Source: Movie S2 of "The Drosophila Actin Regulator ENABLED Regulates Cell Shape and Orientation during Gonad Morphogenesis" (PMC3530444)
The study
The authors ask how two cell lineages, primordial germ cells (PGCs) and somatic gonadal precursors (SGPs), combine to form the embryonic gonad, and test the role of the actin regulator Enabled (Ena). They use live imaging, mutants, antibody staining and a mathematical simulation.

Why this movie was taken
It is part of the basic description of SGP behaviour in wild-type embryos, from middle stage 13 to stage 14; another movie covers early stage 13. SGPs carry the transgene Psix4-egfp::moesin, EGFP fused to the F-actin-binding domain of Moesin, which labels the SGP cell membrane (shown in grey). Its expression is broad in the mesoderm earlier and becomes gradually restricted to SGPs. The transgene is not a PGC marker, and PGCs have no marker of their own here. Single panel, two-photon time-lapse, 40x water objective; the authors used software to reconstruct images into 3D movies. Frames 2 min apart; the file has 30 frames. No clock or scale bar visible; embryo orientation is not stated.

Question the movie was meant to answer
How do the SGPs behave during this period, in shape, protrusions and position, and does the overall form of the gonad change?

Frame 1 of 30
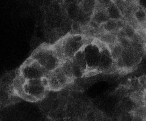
The embryonic gonad is being assembled from two lineages: mesodermal somatic gonadal precursors (SGPs) and the primordial germ cells (PGCs) they come to enclose. From other work, three SGP clusters from neighbouring parasegments join into one band along each side of the embryo. During stage 13 the SGPs send extensions around individual PGCs, and the band compacts into a rounded gonad by stage 15 [PMC5127561]; compaction fails without E-cadherin [PMC1885258]. Here EGFP::Moesin binds cortical F-actin, so it reports SGP outlines and protrusions, and the movie asks how these change as the gonad takes shape.

At mid stage 13 the SGPs already form a continuous but still elongated, irregular band, about twice as long as wide, so cluster joining seems largely done and compaction is not. Labelled SGP cortex curves around several rounded, unlabelled spaces, most completely at one end of the band; these are probably PGCs, though unmarked, and some could be SGP cell bodies or gaps. Near the opposite end, SGPs border a larger, darker space with a ragged, actin-rich edge, and on its far side a bright cell sends out thin spikes, as if SGPs are extending between or over germ cells. Fainter outlines beside the band probably reflect residual six4 expression in other mesoderm, so the gonad's border there is uncertain.

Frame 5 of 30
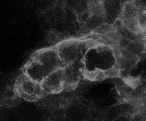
Over these 8 minutes the SGPs close around the large dark space near one end of the band. Their cortex began as a ragged arch facing a spiky cell, and a thin, almost continuous actin-rich rim now runs around it. The space is two-lobed, with SGP cortex notching in from both sides, so it probably holds two PGCs, though an unlabelled gap remains possible. One process reached deep between the lobes within 2 minutes and was gone by the next frame; shorter ones followed. Such probing suggests rapid actin assembly and turnover, although a process could also leave the optical section.

In the rest of the band the SGPs sharpen a central partition: by 4 to 6 minutes a thin, actin-rich line runs along the gonad between two rows of probable PGCs. Within one row, at the far end, the partition between two rounded spaces has instead shrunk to a stub, so wrapping there is either being remodelled or has shifted out of plane. The SGPs on the spiky side now form a broader layer beneath the dark space, and those along one long flank form a smoother border, but the band remains elongated: enclosure is changing faster than overall gonad shape.

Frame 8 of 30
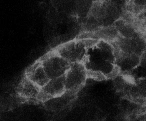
SGPs are now dividing the cell-filled part of the band into separate compartments, and remaking some divisions as they go. Near the far end, the stub noted earlier lengthens again within 2 minutes. By 4 minutes the central partition between the two rows is faint and then interrupted there, while a second, brighter process rises from the outer SGP cortex toward the gap, leaving the end space almost ringed by thin sheets. Further in, two spaces that shared one chamber become separated as actin-rich cortex from the flank meets the remaining part of the central partition. This fits SGPs pushing thin extensions between PGCs to wrap them individually, although sheets moving into or out of the optical section could look similar.

Around the large dark space, the smooth rim becomes ragged with short spikes, so its cortex is still protrusive. The space changes shape without being split and stays darker than its neighbours, which weakens my suggestion that it holds two PGCs; a cell-free gap is as plausible.

SGPs along one long flank form a smoother, continuous arc, but the gonad remains elongated, with no clear compaction yet.

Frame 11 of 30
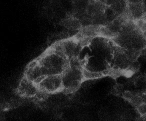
SGPs restore the partition between two rows of probable PGCs. The process rising from the outer cortex at the far end meets the rest of the central partition by about 4 minutes, closing the recent break in one continuous sheet; its outer part then shows two parallel actin-rich lines, probably the two faces of a flattened SGP extension. Enclosure is not one-way: the septum beside the end space fades, so that space opens into its larger neighbour, and a thin septum across the compartment below appears, then weakens. Retraction or movement out of plane could explain both losses.

At the large dark space, a broad SGP projection grows inward from the cell-filled side, while a fine filament extends from the opposite rim, partly closing off a small pocket. By the last frame the projection carries thin branches, suggesting actin-driven probing, though what it contacts is unclear.

The SGP layer beneath that space becomes a smooth strip that now touches a bright cell lying just beyond the gonad's end. The gonad remains elongated, so internal wrapping is still outpacing compaction.

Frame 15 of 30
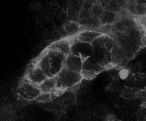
SGPs are now extending between the cells in the formerly open half of the gonad. The broad inward projection thins into a stalk rooted in the outer SGP layer, and its tip settles into a persistent fork by about 6 minutes. The arms curve along neighbouring rounded spaces, as an actin-rich sheet would when wedged between tightly packed cells. This revives the idea that the large space holds several PGCs, although the enlarged pocket beside the fork remains very dark and could be a gap. Nearer the gonad's end, another process rises from the same SGP layer, lengthens over 4 minutes, then becomes shorter and branched, so probing continues.

The SGP border along the long flank extends around this end by 6 minutes, then blurs, perhaps leaving the plane. The bright cell touching the end swells, then rounds into a sphere and detaches from the SGP layer by 8 minutes. It may be a dying cell, a macrophage, or a male-specific SGP, which also carries six4 reporters and is lost by apoptosis in females [PMC1885258], rather than a stable member of the gonad.

Elsewhere, partitions keep rearranging. The gonad's outline is becoming smoother, but it is still elongated.

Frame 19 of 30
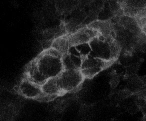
SGPs are now dividing the formerly open half of the gonad from several sides. The forked process branches into a star-like hub by 4 minutes, while a thin extension descends from the opposite SGP layer and nearly meets one arm by 4 to 6 minutes; it then appears shorter and straighter. A third process grows from the end of the gonad toward the hub, marking off a rounded lower compartment that is probably a PGC. Such convergence would let several SGPs share the wrapping of one germ cell. The darkest pocket shrinks into small spaces crossed by fine processes, so it is more likely a gap between cells than a PGC.

Near the far end, the internal partition disappears, leaving one rounded space within a thick SGP ring; retraction or a shift in plane could explain this.

SGPs now cap the formerly open end, giving the gonad a more continuous oval boundary, though it is not clearly shorter. The bright round cell has disappeared from view by 4 minutes, consistent with it not being a stable part of the SGP layer.

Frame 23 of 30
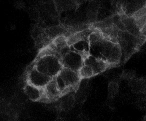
SGPs are now joining separate processes into walls around individual probable PGCs. Beside the star-like hub, one rounded space becomes ringed by actin-rich cortex within about 4 to 6 minutes. Above it, fine arms briefly encircle the dark pocket, then break into short branches. By 8 minutes a straight process links the hub to the outer SGP layer, walling this pocket off from the end space. Loops that form and break before a wall appears suggest actin-driven probing, with adhesion probably stabilising some contacts.

At the far end, the single chamber becomes two-lobed, and a thin septum again separates two rounded spaces. The partition I described as lost may therefore only have left the plane; blurring there at 4 minutes supports a shift in depth. Along the outer row, two sheets emerge near a bright SGP knot and flank a narrow gap.

The end space stays large, its neighbouring process ragged and short of the hub. The gonad now begins to round up: its far tip draws in and its length-to-width ratio, about 2.2 until now, falls to about 1.9. This is probably the start of compaction, although a change in depth at the tip may add to it.

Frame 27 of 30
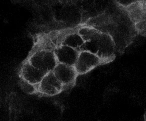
SGPs are now consolidating irregular processes into smooth shared walls around individual probable PGCs. The star-like hub thins into a junction, while the small compartments beside it become one large, rounded-to-polygonal space with a continuous actin-rich border by 4 to 8 minutes. The neighbouring central spaces also gain a sharper partition. In the outer row, the narrow gap closes and its flanking sheets fade to faint lines and a short stub inside one larger compartment. Cortical tension and adhesion probably help smooth these walls, although a different optical section could expose fuller cell profiles.

Other contacts remain unstable. The straight process I took for a wall detaches from the hub by 4 minutes and ends in a changing fork, so it was a temporary link. Fine spikes project from the rim into the end space, indicating continued probing. At the far end, the thin septum shortens to a stub again.

The gonad keeps rounding as its interior tightens: it becomes slightly shorter and wider, and its length-to-width ratio falls from about 1.9 to 1.7. This fits compaction proceeding alongside wrapping.

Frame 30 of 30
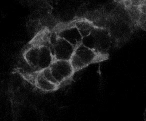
SGPs are still reworking their partitions as the recording ends. At the far end, the stub extends over 2 to 4 minutes into a nearly complete septum between two probable PGCs. The outer compartment's rim then breaks up and fades while spiky cortex projects from the tip, so that cell's wrapping is either opening or leaving the plane.

In the outer row, the faint lines and stub strengthen again into curved sheets flanking a narrow gap, so that space was not permanently simplified; shifting depth may have hidden the sheets.

Near the hub, the forked process rejoins the junction by 4 to 6 minutes, forming a straight wall with a side branch that partly encloses a pocket. The link I called temporary can therefore re-form, as expected if SGPs repeatedly test contacts. The end cap fades, probably partly from depth.

Overall, SGPs have subdivided and wrapped the gonad's interior, and the gonad has rounded up. Its length-to-width ratio fell from about 2.2 to 1.7, mostly because it widened by up to a fifth; it shortened by less than a tenth, and the fading end makes that figure uncertain. Over the hour, the six4-driven label in neighbouring mesoderm also dropped by about half while SGP cortex stayed bright, as expected when expression narrows to SGPs.

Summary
SGPs build the gonad by spreading thin, actin-rich extensions between PGCs while forming an outer layer, and the gonad rounds up as they do so. At 0 min they formed an elongated, irregular band. Labelled cortex curved around probable PGCs at one end, while a large dark space lay at the other. By about 6 min a partition ran between two rows of probable PGCs; it broke near 12 to 14 min and was restored by 18 min, while the flank became a smooth arc. From 20 to 28 min a projection entered the open half and became a forked stalk. By 36 min it had branched into a hub that neighbouring processes approached, and from 44 to 58 min walls around rounded spaces met there. Many septa shortened, vanished and returned within 2 to 8 min, suggesting repeated extension and retraction, although drift in depth explains some changes. Actin turnover probably drives the probing and cadherin adhesion probably stabilises contacts, but neither was tested here. After about 40 min the gonad became rounder, its length-to-width ratio falling from about 2.2 to 1.7.

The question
The movie answers most of the question. It shows clearly that SGPs change from irregular, spiky cells into thin sheets and junctions around individual spaces (frames 1, 8, 23 and 30). They remain protrusive throughout, as the fork at frame 15 and the branched contacts at frames 23 and 30 show. SGP cortex moves into the interior, but I could not follow SGP cell bodies, so their changes in position are largely unresolved. The gonad's overall form does change: its outline stays elongated to about frame 20, then rounds steadily (frames 20, 23, 27 and 30). It widens by about a tenth to a fifth and shortens by less than a tenth. The exact size is uncertain, because one end fades and the optical section shifts, but even the loosest outline of the last frame gives a ratio below 1.9. In the *ena* mutant movie the gonad stays elongated, at about 2.3 or more; that is one gonad each, filmed on different microscopes. Identifying the wrapped cells as PGCs is inference, since they are unmarked.

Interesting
1. *A lasting junction hub.* The fork at 28 min becomes a branched hub, then a junction where several walls meet at 58 min. It may be a shared anchoring site for wrapping. I am moderately sure that it persists, less sure that it anchors anything. Mosaic SGP labelling with tagged E-cadherin, followed by laser cutting, would test this.

2. *Very dark pockets.* Some spaces are darker than the probable PGC compartments, clearly so in the first half hour, and fine processes cross or border them. They may be extracellular gaps that SGPs close. By 36 to 44 min the compartments are nearly as dark, so darkness alone cannot identify a gap. My confidence is low; a PGC membrane marker with an extracellular dye would distinguish gaps from cells.

3. *A bright cell that rounds up.* It lies just beyond the gonad's end, touches the SGP layer from about 18 min, is spherical and detached at 28 min and disappears by about 32 min. It could be a dying SGP, a macrophage or a male-specific SGP, a cell type that dies in females [PMC1885258], or simply have left the plane. My confidence in any identity is low. Caspase and macrophage reporters, with deeper stacks in sexed embryos, would help.

